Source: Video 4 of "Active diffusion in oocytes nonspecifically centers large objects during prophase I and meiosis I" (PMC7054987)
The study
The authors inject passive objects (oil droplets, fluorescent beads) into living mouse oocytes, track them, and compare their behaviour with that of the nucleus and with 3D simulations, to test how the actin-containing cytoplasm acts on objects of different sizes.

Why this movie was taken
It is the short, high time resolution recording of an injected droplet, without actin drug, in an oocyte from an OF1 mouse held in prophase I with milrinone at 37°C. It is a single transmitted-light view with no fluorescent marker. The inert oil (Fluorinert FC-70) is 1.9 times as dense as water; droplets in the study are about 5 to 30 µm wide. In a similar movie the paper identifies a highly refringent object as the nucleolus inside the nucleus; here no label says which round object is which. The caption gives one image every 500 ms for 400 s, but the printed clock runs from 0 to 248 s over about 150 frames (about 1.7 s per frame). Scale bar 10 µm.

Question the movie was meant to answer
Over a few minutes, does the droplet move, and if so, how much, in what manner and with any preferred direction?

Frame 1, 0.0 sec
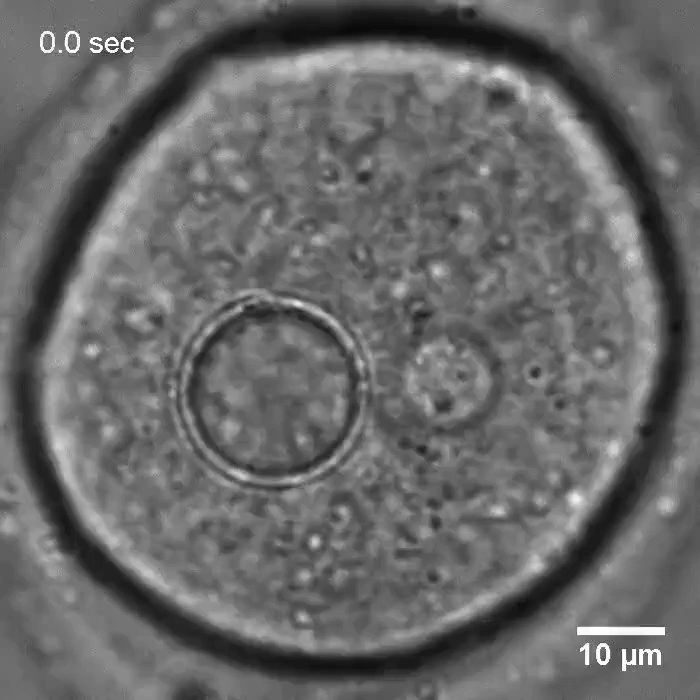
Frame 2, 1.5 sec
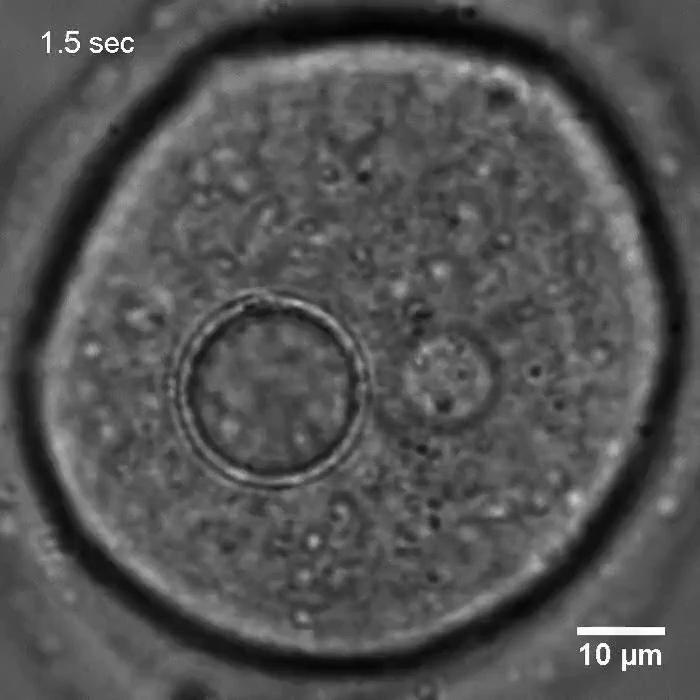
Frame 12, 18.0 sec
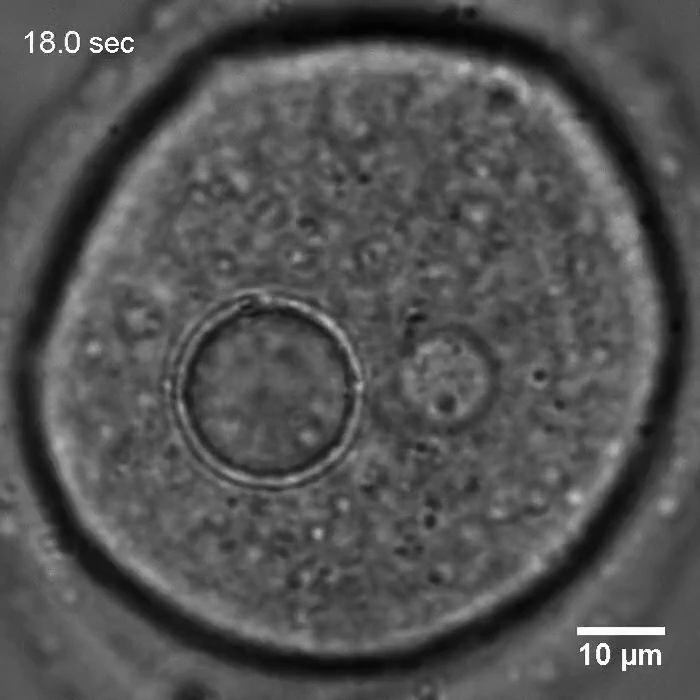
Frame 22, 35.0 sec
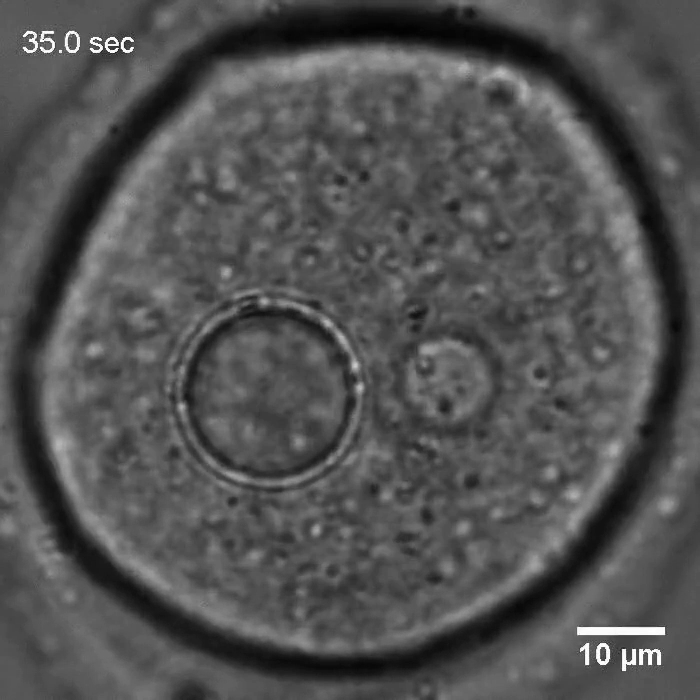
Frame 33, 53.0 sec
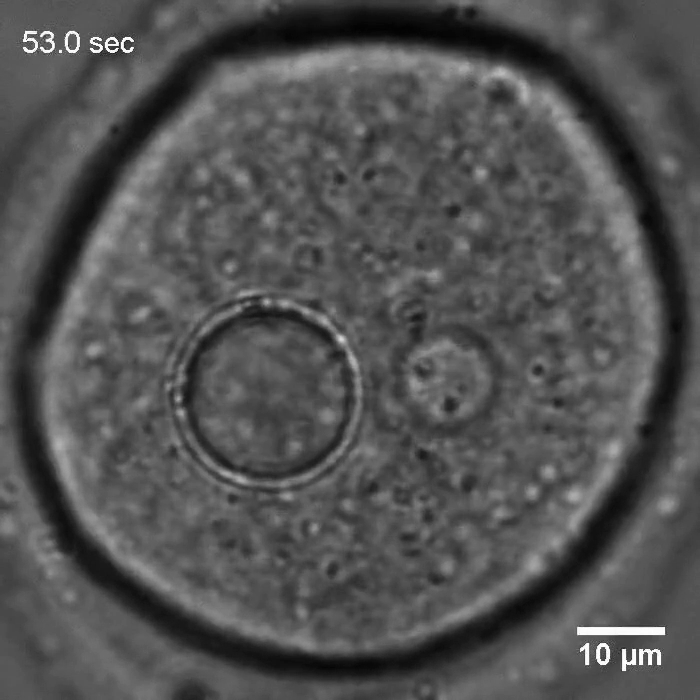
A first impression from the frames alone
The droplet wanders far more than heat should allow in a medium able to stop it sinking. Seen in frames: the rim keeps its size and similar focus for 248 s, while the droplet wanders about 1.5 µm sideways with near-diffusive growth (mean squared displacement about 0.25 µm² over 40 s). Established physics: at a radius near 11 µm, thermal motion this large needs a fluid only about 15 to 25 times as viscous as water, in which oil 1.9 times as dense as water would fall about 10 µm per second. A fluid thick enough to hide sinking for four minutes would make thermal wandering orders of magnitude smaller than seen. Inference: if the droplet is suspended, its own two motions point to active driving without needing a drug comparison. A gel with a yield stress that activity loosens only locally would also fit.

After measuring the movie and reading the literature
Oil drop in egg moves more than heat
In the one untreated egg filmed fast, a heavy oil drop wandered far more than heat alone should move it, as the authors had already concluded using an actin drug, but the film does not show that the drop hangs freely in the egg.

What could not be tested comes first: no z-stack, no density-matched oil, and only one untreated and one Cyto D droplet filmed fast.

The wandering is real in 1 of 1 untreated droplets. The rim, radius 11.0 um, tracks to about 15 nm and covers 1.9 x 1.7 um in 248 s; MSD is 0.27 um2 at 40 s and 1.1 at 100 s, slope about 1.2. Cortex motion gives 0.009 um2 at 40 s and the small round body moves the opposite way. The one Cyto D droplet gives 0.013 um2 at 40 s, much of it cell drift, though its rim is tracked less well and a poorer tracker gave 0.043.

The reader's physics holds. Thermal diffusion and settling share the same friction, so their ratio depends only on kT over weight, here 0.086 nm. Even sinking 20 um during the lag would allow a thermal MSD of 0.007 um2. A thermal explanation would require sinking at 14-18 um/s. In a curved bowl the droplet would fluctuate by about 47 nm. Heat is therefore excluded unless the droplet rests on a flat slippery surface, where the Cyto D contrast still points to actin. This is inference; the force generator itself is untested.

The premise that the droplet is suspended is not shown. With the droplet in focus, the egg edge is a dark band 3.4 um wide with a bright line inside, against 1.2 um in Video 3 frame 1. An optical model gives that bright line only with the focal plane below the equator. The depth, perhaps 5-18 um, is poorly fixed, since band width alone is ambiguous and model contrast does not match. Contact with the lower cortex would need about 23 um: neither shown nor excluded. Videos 5, 7 and 8 look similar. In Video 3 the droplet starts level with the cell outline, then leaves focus within 20 min while nucleolus and cortex do not change. Against general sinking: the Cyto D droplet of Video 8 holds its place for 17 h, and the Video 7 droplet moves inward with little focus change. Light from above is assumed.

The paper already reports and plots the main point: MSD with and without Cyto D, D = 0.072 um2/min, and 'active (i.e., nonthermal) diffusion'. The settling argument was not found there or, by keyword, in the review file. The nearest other opened paper concerns Xenopus nuclear actin and gravity.

Verdict: a sound check of a published conclusion; gravity-assisted centring is only a lead from one oocyte.

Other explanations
(1) Thermal motion of a suspended droplet: needs 19-25 times water viscosity and sinking at 14-18 um/s; <1%. (2) Droplet already resting on lower cortex or nucleus, so not sinking says nothing about viscosity: plausible, about 40%. For: cortex blur consistent with a low plane. Against: estimated depth falls short of the 22.7 um contact depth of a spherical egg; depth is model-dependent. A curved support still forbids micrometre thermal motion; a flat slippery one would defeat the gravity argument and leave only the Cyto D contrast. (3) Tracking or stage error: <1% for the main movie. (4) Sliding downhill under gravity gives the net move: about 5%; the path reverses and distance to the approximate egg centre falls only from 10.5 to 10.2 um. (5) Yield-stress gel loosened locally by activity: about 30%, itself an active explanation, overlaps with the preferred one and cannot be separated here.

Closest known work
Nearest: PMC7054987 (source, opened): same droplets, MSD and nonthermal conclusion, reached by Cyto D. Left as new: only the drug-free settling bound, a calculation rather than a new biological result. PMC4649616 (opened in passages): Xenopus oocyte nuclear actin, about 0.1 Pa, holds nucleoli against gravity but creeps, and actin disruption lets them sediment; differs in compartment and has no active-diffusion test in the passages read. PMC5688094 (abstract opening only): actin-linked active diffusion in Drosophila oocytes, small vesicles. Almonacid 2015 and Feric and Brangwynne 2013 known only as cited in the source; not opened.

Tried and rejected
First circle tracker on Video 5 (fringe hopping, MSD 0.043 at 40 s; replaced). Stage drift (tracked, small). First cortex-band measurement failed from a windowing error, redone. Radius or rim change as a sign of sinking in the main movie: none found. Depth from cortex blur proved loose: simulated band widths of about 3 um also occur at 5-10 um below, and even 5-10 um above, the equator for some settings; only the bright inner line separates the sides, and the movie's contrast (minimum 0.2, line 1.4) is stronger than any simulated (0.5-0.85; up to 1.38). Searches for droplet sedimentation in oocytes found no match.

